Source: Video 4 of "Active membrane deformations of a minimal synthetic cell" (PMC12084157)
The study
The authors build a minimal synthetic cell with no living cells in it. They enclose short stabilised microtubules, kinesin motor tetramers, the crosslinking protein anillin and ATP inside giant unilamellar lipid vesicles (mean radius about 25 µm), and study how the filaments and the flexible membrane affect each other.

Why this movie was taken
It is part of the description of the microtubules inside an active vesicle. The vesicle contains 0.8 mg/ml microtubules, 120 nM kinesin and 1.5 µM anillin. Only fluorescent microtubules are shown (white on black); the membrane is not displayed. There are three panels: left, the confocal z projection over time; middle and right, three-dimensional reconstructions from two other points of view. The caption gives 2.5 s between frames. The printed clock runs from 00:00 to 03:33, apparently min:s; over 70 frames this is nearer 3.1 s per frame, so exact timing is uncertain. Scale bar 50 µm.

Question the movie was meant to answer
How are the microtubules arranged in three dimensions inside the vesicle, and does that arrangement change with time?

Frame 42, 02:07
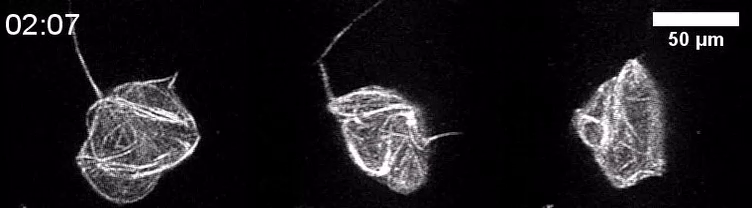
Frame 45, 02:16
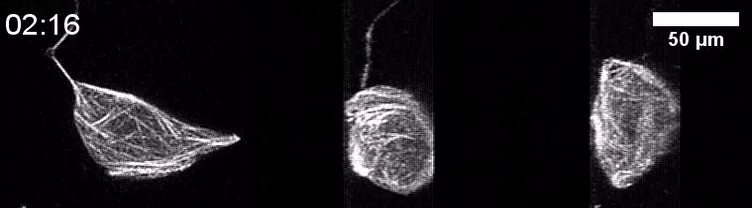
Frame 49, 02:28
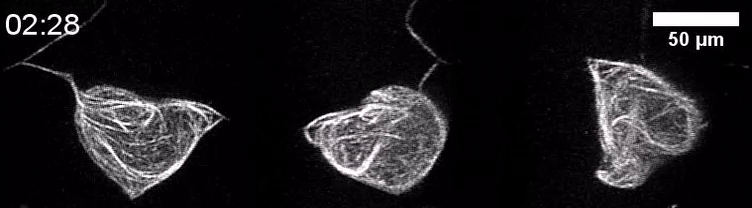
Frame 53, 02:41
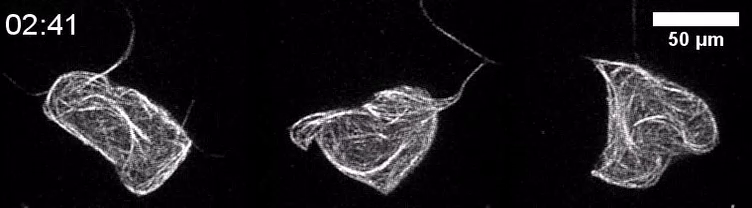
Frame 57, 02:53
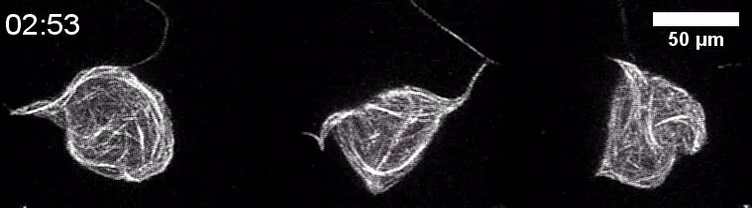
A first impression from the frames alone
A microtubule-containing three-way tube junction runs toward the body far faster than kinesin walks, then splits into two separate roots. Frames: at 02:28 the branch point lies well away from the body. At 02:31 it sits just above the body on a short stem, by 02:37 it has reached the body, and by 02:41 the two arms leave separately. The earlier notes put the first shift at about 35 µm in one frame, roughly 11-14 µm/s at 3.1 or 2.5 s per frame. Established: single kinesin stepping is at most about 1 µm/s, and tension can move junctions through fluid membrane. Inference: the membrane shortens total tube length and carries the microtubules along, so the network's topology changes without motors walking through the junction. The background does not mention junctions inside or between microtubule-bearing tubes.

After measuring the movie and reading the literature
A forked membrane tube slides onto its vesicle
In one artificial cell, once, the visible fork of a thin membrane tube loaded with microtubules shifted about 36 µm in one 2.5-second frame and then opened onto the body as two separate tubes, far faster than motors walk; what drove it was not tested.

This is one event in one vesicle. The raw stacks, slice times and passive controls needed to test its cause were not available.

The vesicle pokes out a long tube filled with microtubules. In frame 44 the tube kinks, and membrane gathers at the kink (z 17-21). A faint third arm appears. By frame 49 there is a fork: an upper arm, a stem bent once more near the body, and a short left arm.

Between frames 49 and 50 the visible fork shifts 35.9 µm, the only such jump in 8 steps. Video 1 is the same vesicle with a 2.5 s clock, so the speed is about 14 µm/s, or 12 on the slower clock. The body moves 4-5 µm. By frame 53 the arms have separate roots. The first reader saw this correctly, but the run is not steady: the stem shortens from 43 to 12 µm, then lengthens to 17.

Is the fork real? The middle panel is a rotating still of frame 48, and there upper arm and stem meet within about 1 µm in depth. The third arm is too faint to place. Video 2, matching frame 50, looks joined, but its depth fits agree only to several µm. Frame 49 has no depth data.

What moved it is inferred. Motors stepping along the strand are too slow; the paper's flow is about 1 µm/s. The angle between upper arm and stem opens from 45° to 143°, as tension would favour. But the new left arm lies where the stem lay, with the same microtubule signal (425 against 439), not the sum of both arms (777). I read this as the upper arm sweeping sideways along a strand that hardly moved, at about even odds. Several measurements count against a simple story: the upper arm's signal is unaccounted for, the left arm then fades to 202, angles reach 26 and 180°, and the node's membrane excess is nearly gone at frame 51. Membrane spots at the near bend before the jump and at the old site after it allow a handover between two nodes.

The paper shows this event without discussing it in what I read. Video 5 is a crop captioned as poking, and Fig. 3c skips the forked stage. Figs 1, 2, 4 and 5 were not opened. The nearest outside paper I opened, PMC10339789, explains three-way nanotube junctions by tension. What is left is a single example on a microtubule-filled tube, so I rate it a new case of a known kind.

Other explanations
1. Tension-driven junction sliding that carries the microtubules (first reader): about 0.2. For: acute angle before, too fast for motors in series, shorter stem and U in view. Against: no 120°, stem re-lengthens, L not U+S.
2. Handover: a second node at the bend near the body takes U while the old vertex dissolves, so no junction travels: about 0.15. For: membrane excess at the bend in frame 49 (z 8.8) and still at the old site in frame 50 (11.8). Against: the bend has only two visible arms in frame 49, and L is rich in membrane along its length (R-G 199-261), which can explain the old-site excess.
3. Elastic unbending of a kinked bundle with membrane following: about 0.1 alone. For: kinks, acute angles. Against: membrane excess and three arms.
4. Crossing in projection or motion during the stack: about 0.05. Against: frame 48 depth fit, joined look in Video 2. Slice timing is untested, and Videos 1, 2 and 5 are the same acquisition, so they do not test it.
5. Kinesin carrying the junction directly: unlikely at this speed (flow about 1 µm/s in the paper); indirect drive through body motion is not excluded.

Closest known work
PMC12084157 (source; text passages and Fig. 3 opened): same event shown as poking, junction not analysed. Nearest outside paper opened: PMC10339789 (passages): fluid nanotubes under tension form three-way junctions at 120° and minimise length; same principle, no filled tubes and no fast run. PMC8355327 (passages): ER junction angles and dynamics, unequal angles read as non-equilibrium forces; smaller scale. Left as new: one case of a fork on a microtubule-filled tube that jumps and ends as two roots, away from 120° angles.
Abstract only: PMC9407364, bacteria extrude filled membrane tubes; PMC11900186, tension bulges nanotube junctions, like the membrane-rich node; PMC12709404, simulated vesicles with active filaments. From memory only, not retrieved: tether coalescence and zipper motion of nanotube Y junctions, probably the nearest physics and able to lower the novelty further.

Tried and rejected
Middle panel as live evidence: rejected, it is a rotating still of frame 48; the right panel repeats with the same period, source frame not matched. Crossing in projection: unlikely for U and S at frame 48; frame 50 fits too noisy to settle it alone. Full merger of microtubule contents: 425, not 777. Steady run: rejected, stem 12.4 to 17.2 µm. A persistent membrane-rich node: not supported at frame 51 (z 2.7). Membrane-only map: too noisy for whole tubes. Second event in Video 1 frames 80-87: no resolvable junction run. First scripts failed on an import.

